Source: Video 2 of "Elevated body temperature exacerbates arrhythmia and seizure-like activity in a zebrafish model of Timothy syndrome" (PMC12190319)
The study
The authors made a zebrafish model of Timothy syndrome 2, carrying a G419R change in cacna1c (the L-type calcium channel CaV1.2; equivalent to human G406R), and examine its heart, brain and behaviour.

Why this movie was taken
It is an example of the high-speed recordings used to measure contraction of each heart chamber separately. A larva anaesthetised with tricaine was filmed under a microscope at 100 frames per second; contraction was measured from mean pixel intensity over time in regions covering the chamber walls. Single greyscale view, no fluorescent marker described. Blue box: atrium; orange box: ventricle. Part A is wild-type and part B homozygous mutant; which one this file is cannot be told from the label or caption. Age is not stated for the video (the text cites it with larvae of 3 to 5 days). Playback is described as half speed, but many frames in this file are repeats. No clock or scale bar.

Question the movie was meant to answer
How often does each chamber contract, and how do the contractions of the two chambers relate in time?

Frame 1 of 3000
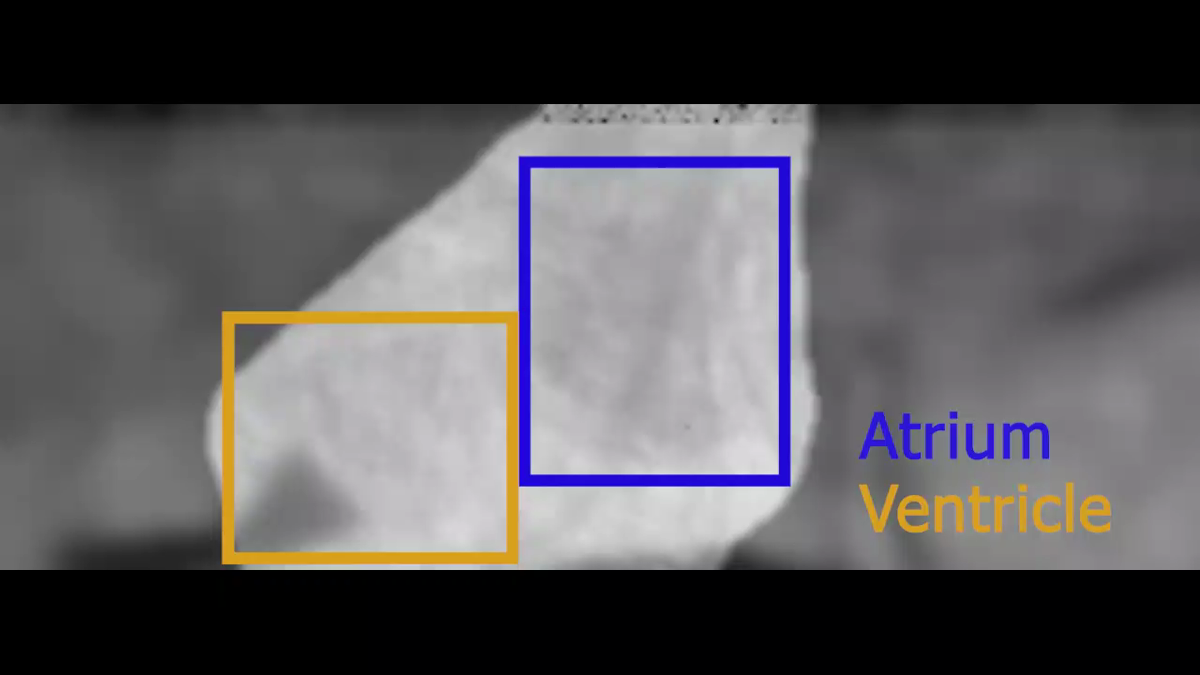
This is the two-chambered heart of a zebrafish larva, the atrium and ventricle lying side by side in their measurement boxes. In the zebrafish heart, pacemaker cells at the atrial inflow start each beat. Excitation spreads through the atrial muscle, slows at the atrioventricular canal, then crosses the ventricle, so the atrium empties into the ventricle before the ventricle ejects. CaV1.2 carries much of the calcium that sustains the action potential and triggers contraction. The human G406R change is known to slow this channel's inactivation, so calcium entry lasts longer. Longer repolarisation could leave the ventricle refractory when the next atrial impulse arrives, and in Timothy syndrome patients this can produce 2:1 block. The movie therefore tests whether each atrial beat is followed by one ventricular beat. I can't say whether this larva is wild-type or mutant.

The phase of the beat cannot yet be judged, because one still shows neither wall moving. With no label, tissue and blood are told apart only by how they transmit light: soft shading crosses the atrial region, and a darker wedge lies within the ventricular region. The sharp-edged pale area is probably a contrast-adjusted patch, so I wouldn't read its outline as the heart wall.

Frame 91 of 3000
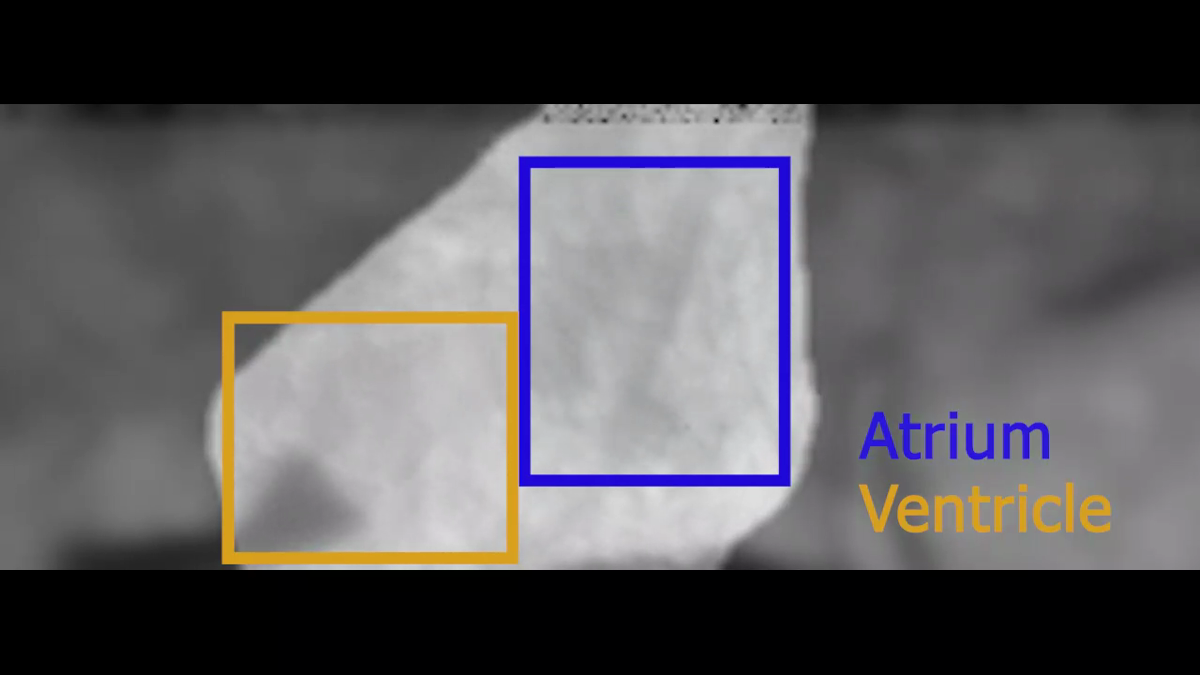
The heart is beating, and the atrium pales twice while the ventricle darkens only once. The atrial region turns pale soon after the start, dims part of the way back, pales again about 35 frames later, then darkens and stays dark through the second half of the interval. The ventricular region is darkest just after the first atrial paling and is already nearly as pale as at rest by the second.

Red cells absorb light, so the simplest reading is that the first atrial contraction fills the ventricle, which then gives up that blood as the atrium refills. Wall thickening or tissue moving through focus could also shift the brightness, and no wall edge can be followed inward to confirm systole. The second paling could be another atrial contraction that the ventricle does not follow, or the atrium being deformed by its neighbour. One cycle cannot decide between 1:1 and 2:1 conduction.

The dark wedge in the ventricular region stays fixed, so it is probably not contracting muscle or pumped blood.

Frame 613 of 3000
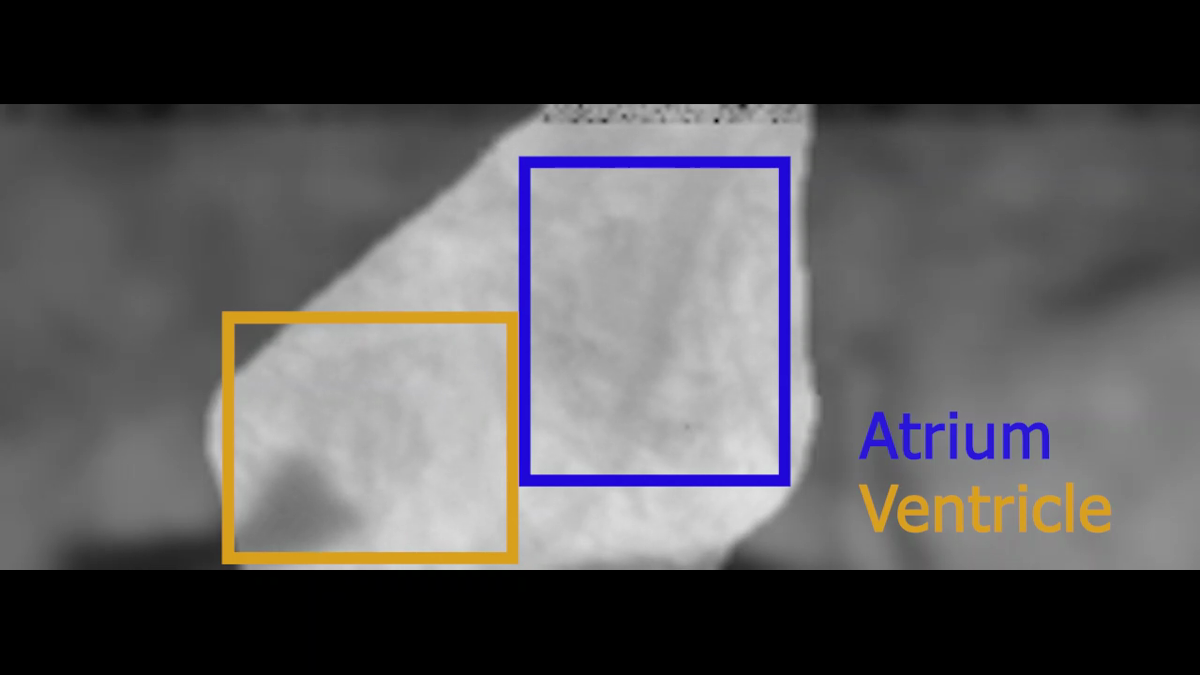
The heart is still cycling, with an atrium that empties quickly and refills slowly, and it again pales twice per ventricular cycle. The atrial region goes from broadly dark to pale in about ten frames, leaving a small dark remnant. The ventricular region becomes darker and more mottled over the same frames, as expected if atrial systole pushes red cells into it. The ventricle then pales as the atrium's dark area widens from a narrow wedge, so it has probably ejected.

A second atrial paling, about half as deep in overall brightness, interrupts refilling. It begins when most of the ventricle's paling is over, and its lower part becomes as pale as in the first. Ventricular pull on the atrium should be strongest earlier, during ejection, so a second atrial beat that fails to conduct is a serious alternative. The ventricle does not darken with it, so passive filling of a relaxing ventricle does not explain it either. The atrium then darkens broadly and stays filled for the last part of the cycle. Genotype is still undecided.

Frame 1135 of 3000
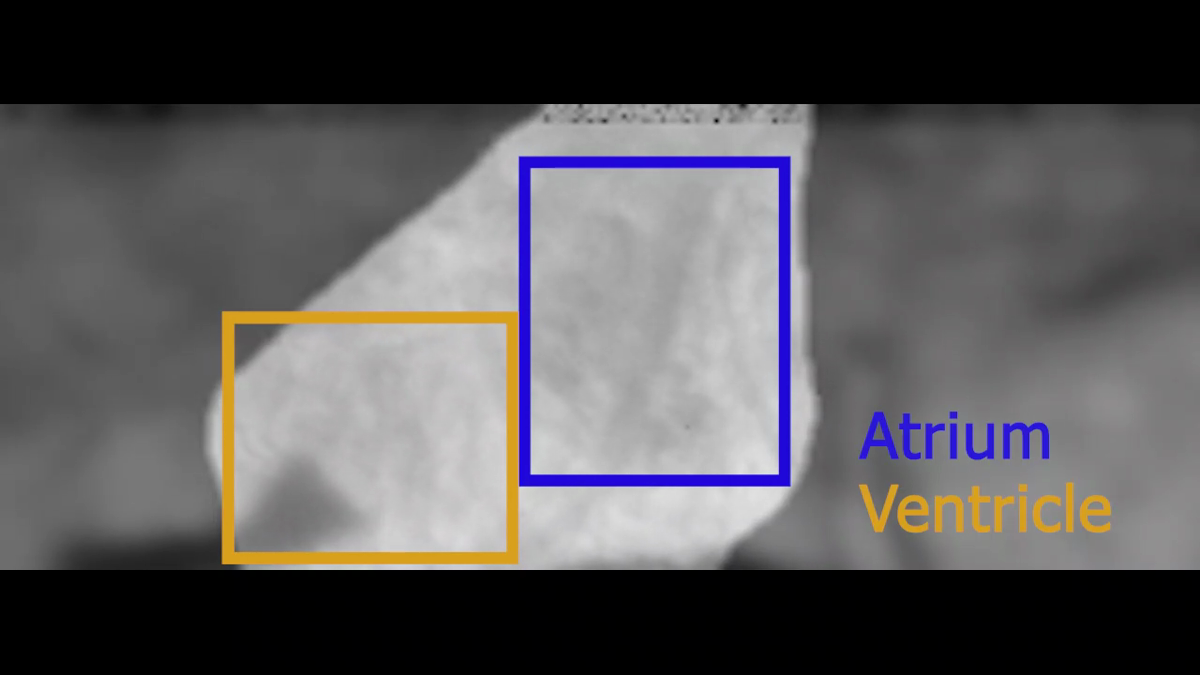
The heart keeps the same rhythm many beats later: the atrium empties into the ventricle, and the ventricle ejects while the atrium partly refills. The atrial region fades from dark to a narrow wedge as the ventricular region turns darker and mottled. The ventricle then pales steadily and is almost back to its resting level before the atrium's second paling, which it does not answer by darkening again. The atrium next darkens across the chamber and stays full beside a pale ventricle.

The second paling recurs in each cycle examined, so it is part of the rhythm and not an occasional stray contraction. It comes about 35 frames after the first and is followed by a longer filled phase. That is not the even spacing of simple 2:1 block, but two atrial beats per ventricular beat need not be evenly spaced: the second could be early, or the pacemaker could slow after it. Because it follows most of the ventricular ejection, ventricular pull fits its timing poorly. A non-conducted second atrial beat is therefore plausible, and genotype remains undecided.

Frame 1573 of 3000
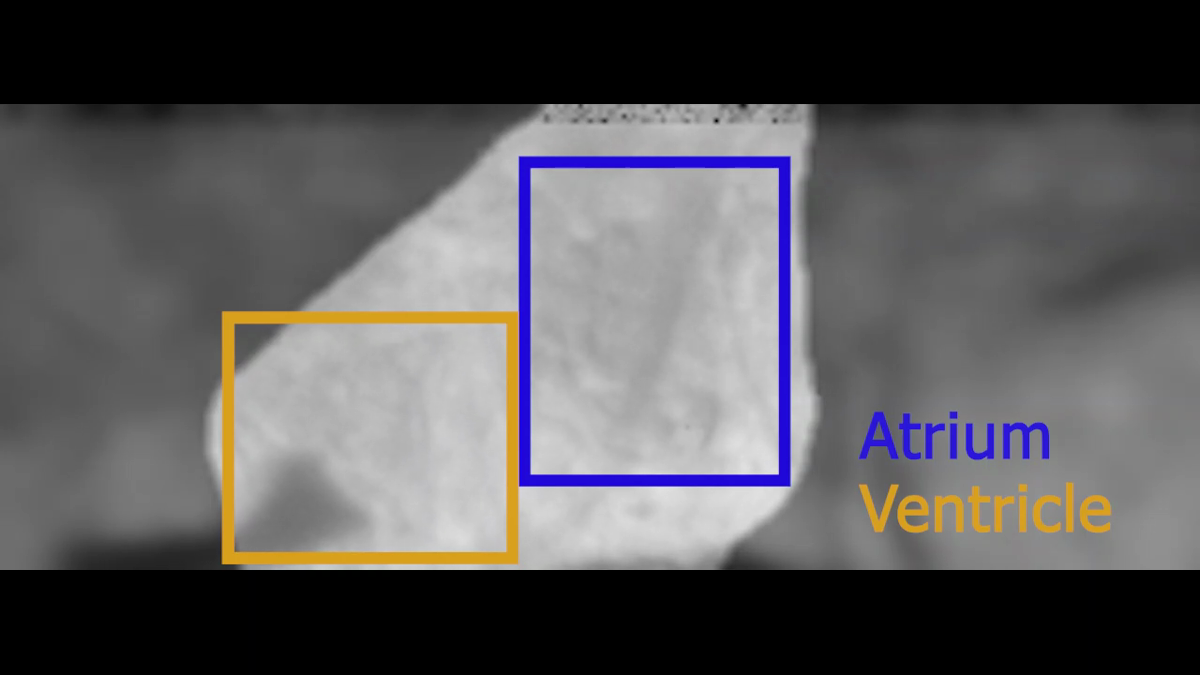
This cycle again has two atrial palings and one ventricular filling and ejection. The atrium goes from dark to pale as the ventricle darkens, and its dark area then widens from a narrow wedge while the ventricle pales. About 35 frames after the first paling, the lower atrium clears quickly beneath a rounded upper dark area. The ventricle, already almost fully pale, does not darken, and the atrium soon fills across the whole chamber.

The lower atrium becomes as pale the second time as the first, so this is a substantial event, though the upper part hardly clears. An atrial contraction against a closed canal, or against a ventricle that cannot yet fire again, could move blood from the lower atrium back toward the upper part. Pull from the ventricle should instead enlarge the atrium, and earlier, during ejection. The ventricle then stays pale while the atrium stays full, so little blood seems to cross before the next conducted atrial contraction. Slow CaV1.2 inactivation could keep the ventricle refractory in this way, but one cycle does not establish the genotype.

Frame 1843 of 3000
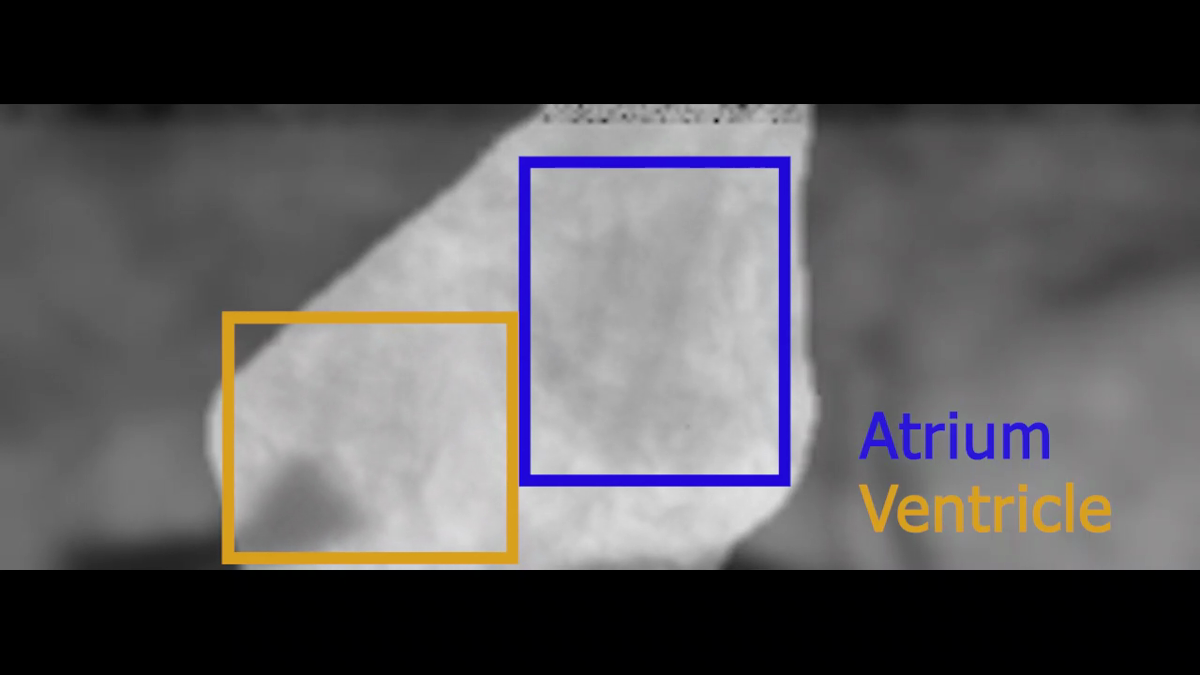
The ventricle fills and ejects once in this cycle, while the atrium empties fully once and partly a second time. The atrium first goes from full and dark to pale as the ventricle darkens with the blood it probably receives. The ventricle then pales as the atrium partly refills. Only when the ventricle has nearly finished paling does the atrium clear again: its lower part becomes as pale as before, its upper part stays darker, and within about ten frames the whole chamber is darkening. The ventricle remains pale beside the filled atrium.

The second paling adds no visible blood to the ventricle. It starts about 32 frames after the first, well before the midpoint of the cycle, and the filled phase after it is longer. A second atrial beat reaching a ventricle or canal that has not yet recovered would look like this. Ventricular deformation of the atrium is less likely, since most ejection is over. The pattern leans toward two atrial beats per ventricular beat, but brightness alone cannot show that the atrial muscle fired twice.

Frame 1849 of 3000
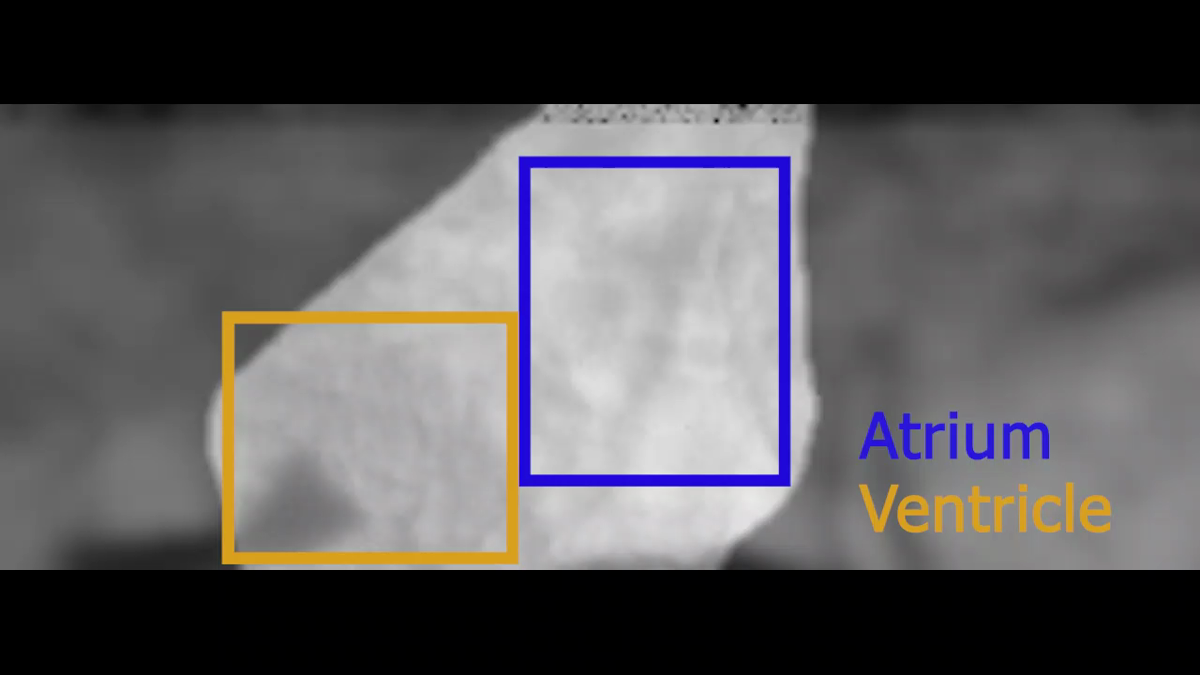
The atrium is contracting and passing its blood to a ventricle that has not yet begun to eject. The atrial dark field, full at first, draws in to a central band and then breaks into faint remnants. The ventricle is already dimmer when the atrium is only partly empty, and becomes darker and more mottled as the atrium pales further. These opposite changes overlap, as expected if red cells cross an open atrioventricular canal, although ventricular wall thickening could add to the dimming.

The ventricle was pale until this point, so most of its visible filling does seem to come from this atrial contraction. No ventricular paling follows yet, which fits the conduction delay at the canal, but repeated frames prevent me from timing it in milliseconds. The intermediate stage shows that emptying takes several frames. This step covers only the main atrial beat, so it doesn't settle the second paling, conduction ratio or genotype.

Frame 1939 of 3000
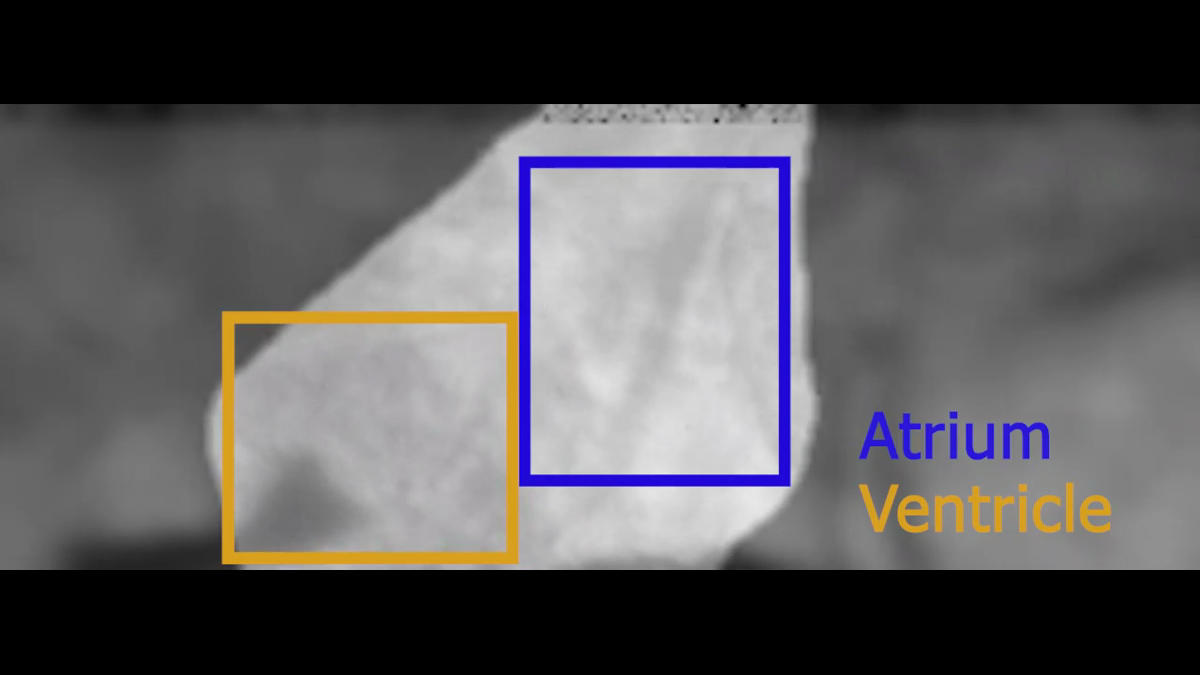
The heart runs one full ventricular cycle, with one filling and ejection, while the atrium pales twice before its next main emptying. The atrium relaxes as blood returns, and its dark area spreads from a faint band to a wedge. The ventricle is still dark when this refilling begins and pales as it proceeds, so atrial relaxation overlaps ventricular ejection.

Just as the ventricle is nearly pale, the atrium clears again, most strongly in its lower part, with a rounded upper dark area remaining. The ventricle does not darken. The atrium then refills and stays full until the next main contraction, when it pales and the ventricle darkens again. The second paling begins about 36 frames after the first, and the next main emptying about 53 frames later. With the ventricle already back near rest, this looks more like an atrial beat that fails to cross the canal than an effect of ejection. It fits two atrial beats per ventricular beat, unevenly spaced, although only brightness reports the contraction.

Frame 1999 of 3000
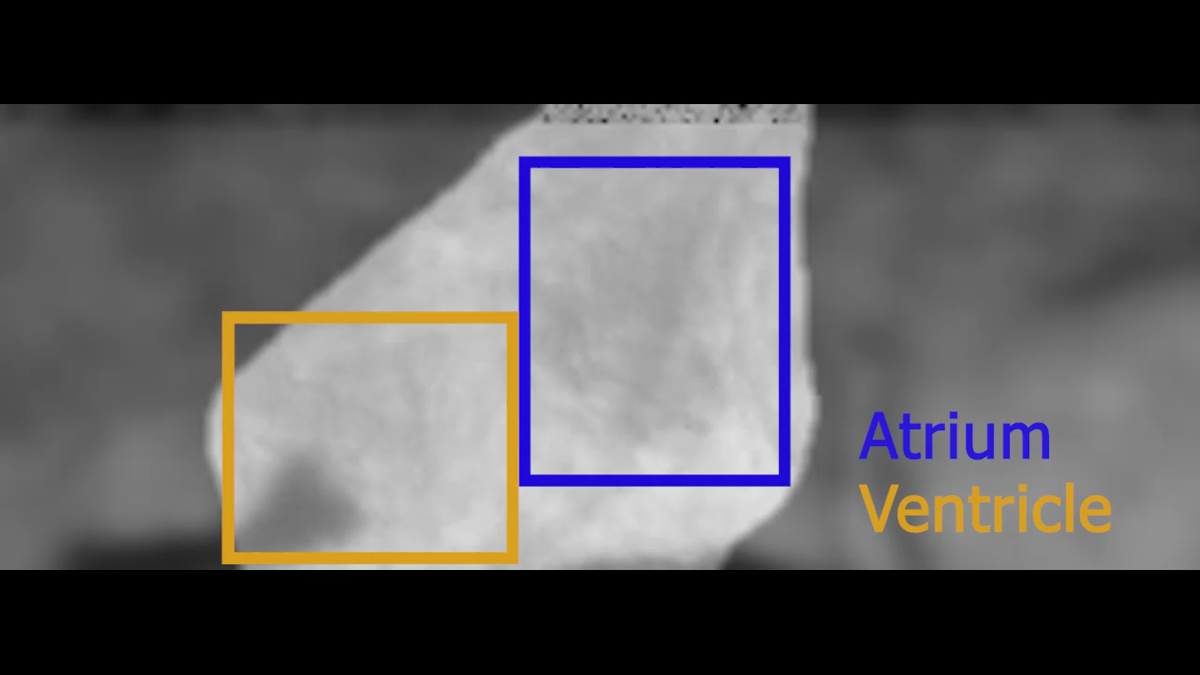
The heart passes from atrial emptying to ventricular ejection, and the atrium then pales a second time without filling the ventricle. The atrium starts nearly empty, with a narrow dark band, and darkens in stages as blood presumably arrives from the venous inflow. The ventricle starts dark and mottled and pales steadily over the same frames, so its ejection overlaps atrial refilling. It is nearly back to its resting paleness before the atrium is full.

The atrium then clears again, its lower part becoming as pale as in the main emptying while a rounded upper area stays dark. This is a definite second event, about half the depth of the first in average brightness. The ventricle does not darken, so little or no blood crosses the canal. The atrium recovers within about ten frames, faster than after its main emptying, which suggests that blood shifted within the chamber or toward the inflow and came back. An atrial contraction against a ventricle that has not recovered would do this. Ventricular pull fits less well because most ejection has already finished.

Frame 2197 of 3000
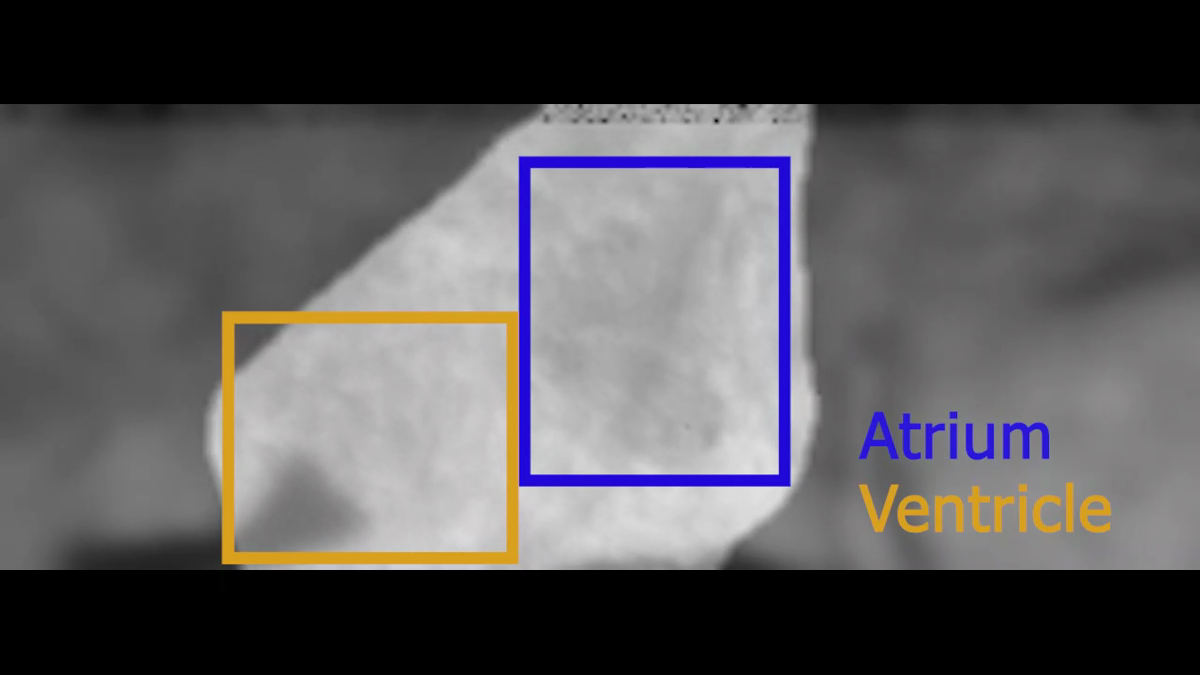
The ventricle fills and ejects once in this cycle, while the atrium again withdraws blood twice, so the rhythm does not look 1:1. The atrium starts full, then empties to a thin band while the ventricle darkens with the blood it receives. The atrium partly refills as the ventricle pales, then pales again while the ventricle is only slightly dim and mottled. Soon afterward the atrium darkens broadly beside a pale ventricle, and both stay that way, fitting completed ejection and a filled atrium.

The second paling is incomplete: the lower atrium clears as fully as before, while a rounded dark area persists above. A weak atrial beat closing against a canal or ventricle that cannot yet respond would shift blood this way. The contracting ventricle should have deformed the atrium earlier, when it was ejecting most. The interval from main emptying to second paling is about 34 frames, clearly less than half the cycle of about 88, so any 2:1 pattern here is unevenly spaced. Genotype remains undecided.

